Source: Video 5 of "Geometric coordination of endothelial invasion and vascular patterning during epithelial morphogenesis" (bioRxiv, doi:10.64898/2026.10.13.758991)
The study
The authors culture epididymides from mouse embryos and use two-photon live imaging, drugs and modelling to study how endothelial cells, which form blood vessels, behave while the epithelial tubule of the organ changes shape.

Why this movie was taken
It is part of the long-term ex vivo imaging used to follow endothelial fronts and tubule shape together. One greyscale panel. The signal is most likely membrane-anchored Venus from Hoxb7-myr-Venus mice, which labels both the epithelial tubule and endothelial membranes, so brightness alone does not tell them apart; the caption does not name the reporter. No drug treatment is mentioned. The exact embryonic stage is not stated for this movie (the study used E15.5 to E17.5). There are no arrows or structure labels in the two frames seen. The printed clock runs from 0 to 720 min; 145 frames fit the stated usual interval of 5 min. Scale bar 50 µm.

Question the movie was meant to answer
How do the shape of the tubule and the position of the nearby endothelial front behave over time, and is there any relation between them?

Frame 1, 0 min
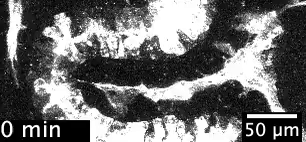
The developing epididymis is a single epithelial tubule that lengthens and folds inside mesenchyme, while endothelial cells extend a vessel network through the same tissue. In sprouting vessels generally, leading cells probe ahead with thin protrusions, guided by VEGF and matrix, and followers form the stalk behind them. Bending could influence this by changing the space, mechanical stress or signals next to the tubule, and vessels might in turn affect the tubule. The movie follows both for 12 h, although movement together would not by itself show which drives which.

At the start the tubule already appears bent. Its probable epithelium forms two broad arms joined by a patchy, dimmer region, like a hairpin. The comb-like stripes along the arms are mostly 5–15 µm wide, so they are probably whole columnar cells carrying more Venus than their neighbours, and a patchy bright midline through the bend is probably where cell apices meet. Unlabelled space, presumably mesenchyme, fills the concavity. From a broad branched junction at the open end, a probable endothelial strand reaches well over 100 µm into it, thinning to a fine tip near the inside of the bend, with a fainter side sheet below. Outside the bend, a second strand ends in thin filaments, resembling a sprout tip. Venus probably marks both tissues, so I identify them by shape; one frame cannot show whether either front is advancing.

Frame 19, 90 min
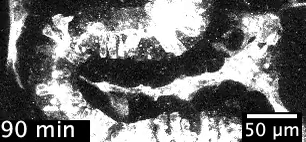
The endothelium is remodelling locally while the tubule's bend stays almost the same, so over these 90 min endothelial activity does not need a matching change in tubule curvature. The central front has not advanced: its fine tip remains near the inside of the bend and is, if anything, several micrometres back. Behind it, though, the distal strand has thickened, as if cell bodies or cytoplasm moved forward into a path already occupied by the thin protrusion, although a shift in focus could contribute. The side sheet has become a more compact wedge.

At the branched junction, a spur that separated two gaps shortens away within about an hour, leaving a smooth edge. On the opposite side, a short branch persists, and faint signal now nearly encircles the gap beside it. This could be the start of a loop between neighbouring sprouts, but one plane cannot establish fusion. The sprout outside the bend shifts its tip only slightly.

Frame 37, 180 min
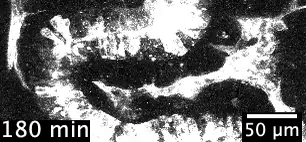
The central front now retreats while the tubule's bend keeps nearly the same shape, so local endothelial behaviour remains separable from obvious bending. Its fine tip holds until about 105 min, withdraws roughly 10–15 µm by 150 min, then stays put and blunt. A stepwise pullback suggests that the leading protrusion lost adhesion and contracted, probably through actomyosin, while the thick stalk stayed anchored. Meanwhile the side sheet spreads into a mesh continuous with the strand, so membrane or cells may be redistributing sideways, though movement through the focal plane could contribute.

The possible loop at the junction fails to close: its faint far side disappears, leaving an open branch and an isolated bright body, perhaps a fragment or a cell crossing the plane. Within the junction one slit widens as another gap fills, and its outer lobe meets a thin strand, a possible connection. Outside the bend, the second sprout's filament extends several micrometres to the tubule's edge, so the two fronts behave differently beside the same bend.

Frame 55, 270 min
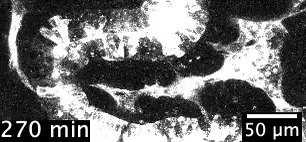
The central endothelial strand shifts from retreat to renewed probing, mostly from its flank, so its stalk is still able to branch. Around 240 min a thin process leaves mid-strand, and by 270 min it spans about 25 µm of mesenchyme to the tubule's lower arm. A fainter line toward the upper arm may be a second process. A spike nearer the tip is prominent at 240 min but shrinks to a stub, suggesting trial-and-error probing, probably driven by actin. The leading tip dips back, then re-extends as a fine point, a net gain of only a few micrometres.

The strand's link at the junction's outer lobe persists, and its internal slit narrows. Outside the bend, the second sprout's filament thickens at the tubule's edge. The isolated body changes shape and leaves the plane by 225 min while similar bodies appear elsewhere, making motile cells more likely than fragments of a failed loop.

The bend itself has stayed within about 1 µm of its starting place, and a rounded epithelial patch emerges inside it, perhaps from local bulging or a focus shift. The tubule is not static, though: columnar cells of the lower arm have slid about 12–14 µm toward the junction since 0 min, roughly 3 µm per hour, while the upper arm has hardly moved. The lower arm is probably lengthening or being pulled along, although a slow tilt of the tissue could contribute.

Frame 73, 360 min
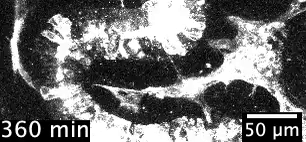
The tubule's bend begins to move inward and the endothelial tip moves back with it, while the strand invests in its flank bridges. From about 280 min the midline of the bend shifts steadily toward the junction, roughly 3–4 µm by 360 min, and the tip recedes by a similar amount, so their separation stays near 33 µm. The strand and side sheet behind the tip shift the same way, so part of this is probably tissue being carried along rather than protrusions retracting.

The process reaching toward the lower tubule arm has persisted throughout and thickened, so it looks stabilised rather than transient. On the opposite side, the earlier faint line returns as a short filament around 315–330 min, then spans to the upper arm by 345 min and remains at 360. Such speed fits actin-driven filopodial extension, perhaps followed by adhesion, though movement into the plane could contribute. Smaller spurs come and go along the gap below the junction. Near the junction, scattered bright specks gather into a compact, shape-changing body, possibly a motile phagocyte carrying Venus-positive debris.

In the upper arm, the comb-like epithelium becomes locally disordered and a bright, rounded cell stands out by 360 min; it may be rounding for division or dying.

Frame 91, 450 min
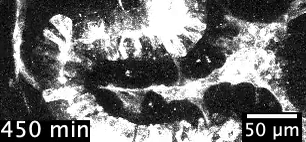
The bend keeps moving toward the junction and the central tip slips back with it, while the strand keeps its two flank bridges. The bend's midline advances another 2–3 µm and the tip loses roughly 5 µm, so their separation changes only from about 33 to 35 µm. Away from the bend, the space between the two arms also starts to widen, by some 5 µm since 270 min, as the lower arm's edge moves outward.

The upper-arm bridge lasts all 90 min and develops a broader base, which favours a held adhesion over a passing filopodium. The lower bridge is bright and thick through about 420 min, then narrows to fine threads that still reach the epithelium, probably as cytoplasm drains back or the process leaves focus. Below the junction, one filament reaches over 20 µm at 380 min, shortens to about half that by 420 min and lengthens again by 450 min, while neighbouring spurs fade.

Outside the bend, the second sprout branches: a spike appears around 390 min, and by 450 min a faint filament extends some 25 µm into tissue away from the tubule.

The rounded epithelial cell is drawn out into a column by about 375–380 min. No daughter pair is resolved and it rounded within the wall, whereas tall epithelia generally divide at the apical surface (PMC5122735), so reshaping or a focus shift is as likely as division. The body near the junction repeatedly fragments and regroups, still consistent with a debris-laden phagocyte.

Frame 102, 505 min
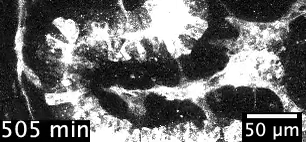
The bend makes its fastest inward move so far, and the central endothelial tip gives way after a delay. The bend's midline advances about 4 µm in 55 min. The fine tip holds its place until about 480 min, letting the gap narrow slightly, then drops back roughly 6–7 µm by 495 min and ends blunter. Loss of a distal adhesion followed by recoil would fit so quick a withdrawal, though the thread may have left focus. Both flank bridges survive, and the lower one broadens again, so its earlier thinning did not mean lasting detachment.

The sprout outside the bend shifts its extension toward the surrounding tissue, so the 450 min filament looks like a real new branch: by about 470–485 min it is brighter and continuous with the parent strand, and it persists. The older tubule-directed branch becomes a blunt, spindle-shaped process separated from the epithelial edge. Its tip gives up only a few micrometres while the epithelium itself moves away by about 4 µm, so the gap opens partly because the tubule leaves it behind.

Above the upper arm, another probable endothelial filament extends roughly 5–10 µm toward the tubule. Epithelial columns on the outer side of the bend shift in the direction of the lower arm and change outline, as expected if epithelium is moving around the bend, though focus may contribute.

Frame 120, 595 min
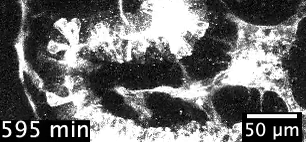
The central endothelial front falls back faster than the bend follows, so the two separate. The tip recedes about 8–9 µm while the bend's midline advances about 3 µm, and the distance between them grows from about 37 to 42 µm. The swelling of the strand behind the tip shifts only about 4 µm, so the distal strand itself shortens, probably by contraction or withdrawal of its leading cell, on top of being carried with the tissue.

The endothelium keeps probing from its flanks and junction. Below the junction, the thin filament collapses to a stub by 525–535 min, regrows from about the same place from 550–560 min, and by 595 min extends over 20 µm, with a small spur beside it. This repeats the shortening and regrowth seen around 380–450 min, and suggests that a local actin-organising zone outlasts the failed filopodium.

The junction's edge facing the upper arm turns ragged from about 565 min, putting out short spikes and faint filaments, as if a new region is becoming exploratory. Both flank bridges persist, the upper one at its brightest near 585 min; a bright body beside it at 520–550 min then leaves, fitting a motile cell passing by.

Outside the bend, the tubule-directed branch reaches back to the epithelial edge by a fine thread while the other branch remains, so its separation was temporary. Epithelial cells near the bend show clearer, more separated outlines, from shape change or focus.

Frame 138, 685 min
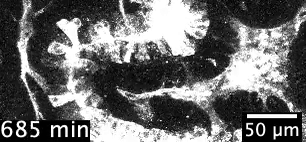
The bend's inward movement slows and stops by about 655 min, and the central endothelial tip settles at nearly the same time. The midline gains about 2 µm and the tip recedes about 3 µm, leaving some 44 µm between them, twice the distance at the start. Away from the bend, the space between the arms is about 15 µm wider than at 270 min, so the concavity has opened as well as shortened.

The endothelium keeps both flank contacts. The upper-arm bridge, present since about 345 min, dims by more than half from 600 to 660 min but is still traceable from strand to epithelium at 665–685 min, so it thinned or partly left focus rather than detaching. The lower bridge broadens to about twice its earlier width. The strand behind the tip thins and bows several micrometres toward the lower arm, perhaps because pulling forces became less balanced.

Below the junction the small spur shrinks to a stub, while its neighbour persists and widens at its base into a partition beside a rounded gap. On the edge facing the upper arm, most spikes fade but two fine processes up to about 20 µm long remain at 665–685 min, so some probing is sustained. A rounded cell stands out in the side sheet at 635–670 min, then blurs; it may be rounding or passing through. A shape-changing body lingers by the junction, probably a motile cell. Outside the bend, the outer strand extends new filaments from about 625 min, clearest at 655–670 min.

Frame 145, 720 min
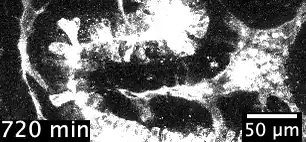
The bend stays where it stopped, and the endothelium resumes probing at its leading tip. A fine process extends roughly 10–15 µm ahead of the central strand toward the inside of the bend by 710 min, then dims by 720 min while the thicker strand behind barely moves. This fits another filopodial probe without cell bodies following, although the thread may be leaving focus.

The upper-arm bridge remains a faint thread traceable from strand to epithelium at 710–720 min. The lower bridge stays broad and brightens toward the epithelium, consistent with cytoplasm or membrane moving into a maintained contact. The body by the junction breaks into specks and regroups, still resembling a debris-laden phagocyte. Outside the bend, the outer strand's side filament thickens at its base while its far end fades.

Over 12 h, the bend's midline moved about 17 µm toward the junction, almost all of it between 280 and 655 min, and the endothelial strand's thicker tip moved back in the same direction over that period. The first retreat, at 105–150 min, came before the bend moved, so the front does not need bend movement to retract. Later the two changed together, but this movie cannot show whether the tubule displaced the endothelium, the endothelium withdrew, or both were carried by movement of the surrounding tissue.

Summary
The epididymal tubule folds inside mesenchyme while endothelial cells extend, test and withdraw processes through the same space. Here a hairpin was already formed at 0 min but did not stay the same. Columnar cells of the lower arm slid 35–40 µm toward the junction over 12 h, while an upper-arm column moved only about 5 µm. The bend stayed in place until about 280 min, then moved inward about 15 µm by 655 min, and the space between the arms widened by about 15 µm away from the bend. The central endothelial front began near the inside of the bend, pulled back about 13 µm at 105–150 min, re-extended slightly, then moved back with the bend. Its distance from the bend's midline doubled overall, from about 21 to 44 µm.

The stalk meanwhile formed flank contacts. A process reached toward the lower arm at 240–270 min, persisted and was broad by 720 min. Another spanned to the upper arm from about 345 min, dimmed after 600 min but remained traceable. The junction also repeatedly produced filaments, while the strand outside the bend kept two branches from about 450 min. Actin-driven probing with selective stabilisation by adhesion probably explains this, although neither was measured and focus changes contribute.

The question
Tubule geometry changed locally, and retraction of the nearby endothelial front accompanied it, but not in every phase. The first retreat came while the bend was still within about 1 µm of its starting place. From about 280 to 480 min bend and tip moved the same way with their separation held at about 33–35 µm; after that the tip fell back faster, and both settled by about 655 min. Between 270 and 690 min the tip moved about 26 µm, while the swelling of the strand and the side sheet behind it moved 15–17 µm, much like the bend. Much of the later retreat is therefore probably tissue carried along together, with some 10 µm of shortening at the tip itself. Regions moved at different rates, so whole-field drift does not explain this, although slow rotation through the single plane could contribute. One bend, with a marker probably shared by both tissues, cannot show whether the tubule displaces the endothelium, the reverse, or a third movement drives both.

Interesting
First, the lower flank bridge changes from a thin process (240–450 min) to a broad one (720 min), despite temporary thinning. It may be a filopodium maturing into a vessel branch. I am fairly confident it persists, less so that it is a vessel. Volume imaging with endothelial nuclear, VE-cadherin and lumen markers would test this.

Second, a filament below the junction lengthens and shortens repeatedly from nearly one site (long at 380, 460 and 575 min; short at 420 and 530 min), and a broader process is present there at 720 min. A persistent actin or VEGF-receptor zone could bias branching. My confidence is good for regrowth, low for mechanism. LifeAct imaging with local VEGF or Arp2/3 inhibition would test it.

Third, epithelial columns in the fan on the outer side of the bend shift by about 12 µm toward the lower arm as that arm slides. The tubule may be moving around its own bend, perhaps because one arm elongates faster. My confidence is moderate for the movement, low for its cause. Three-dimensional tracking of mosaic-labelled cells, with proliferation or myosin blocked locally, would help.

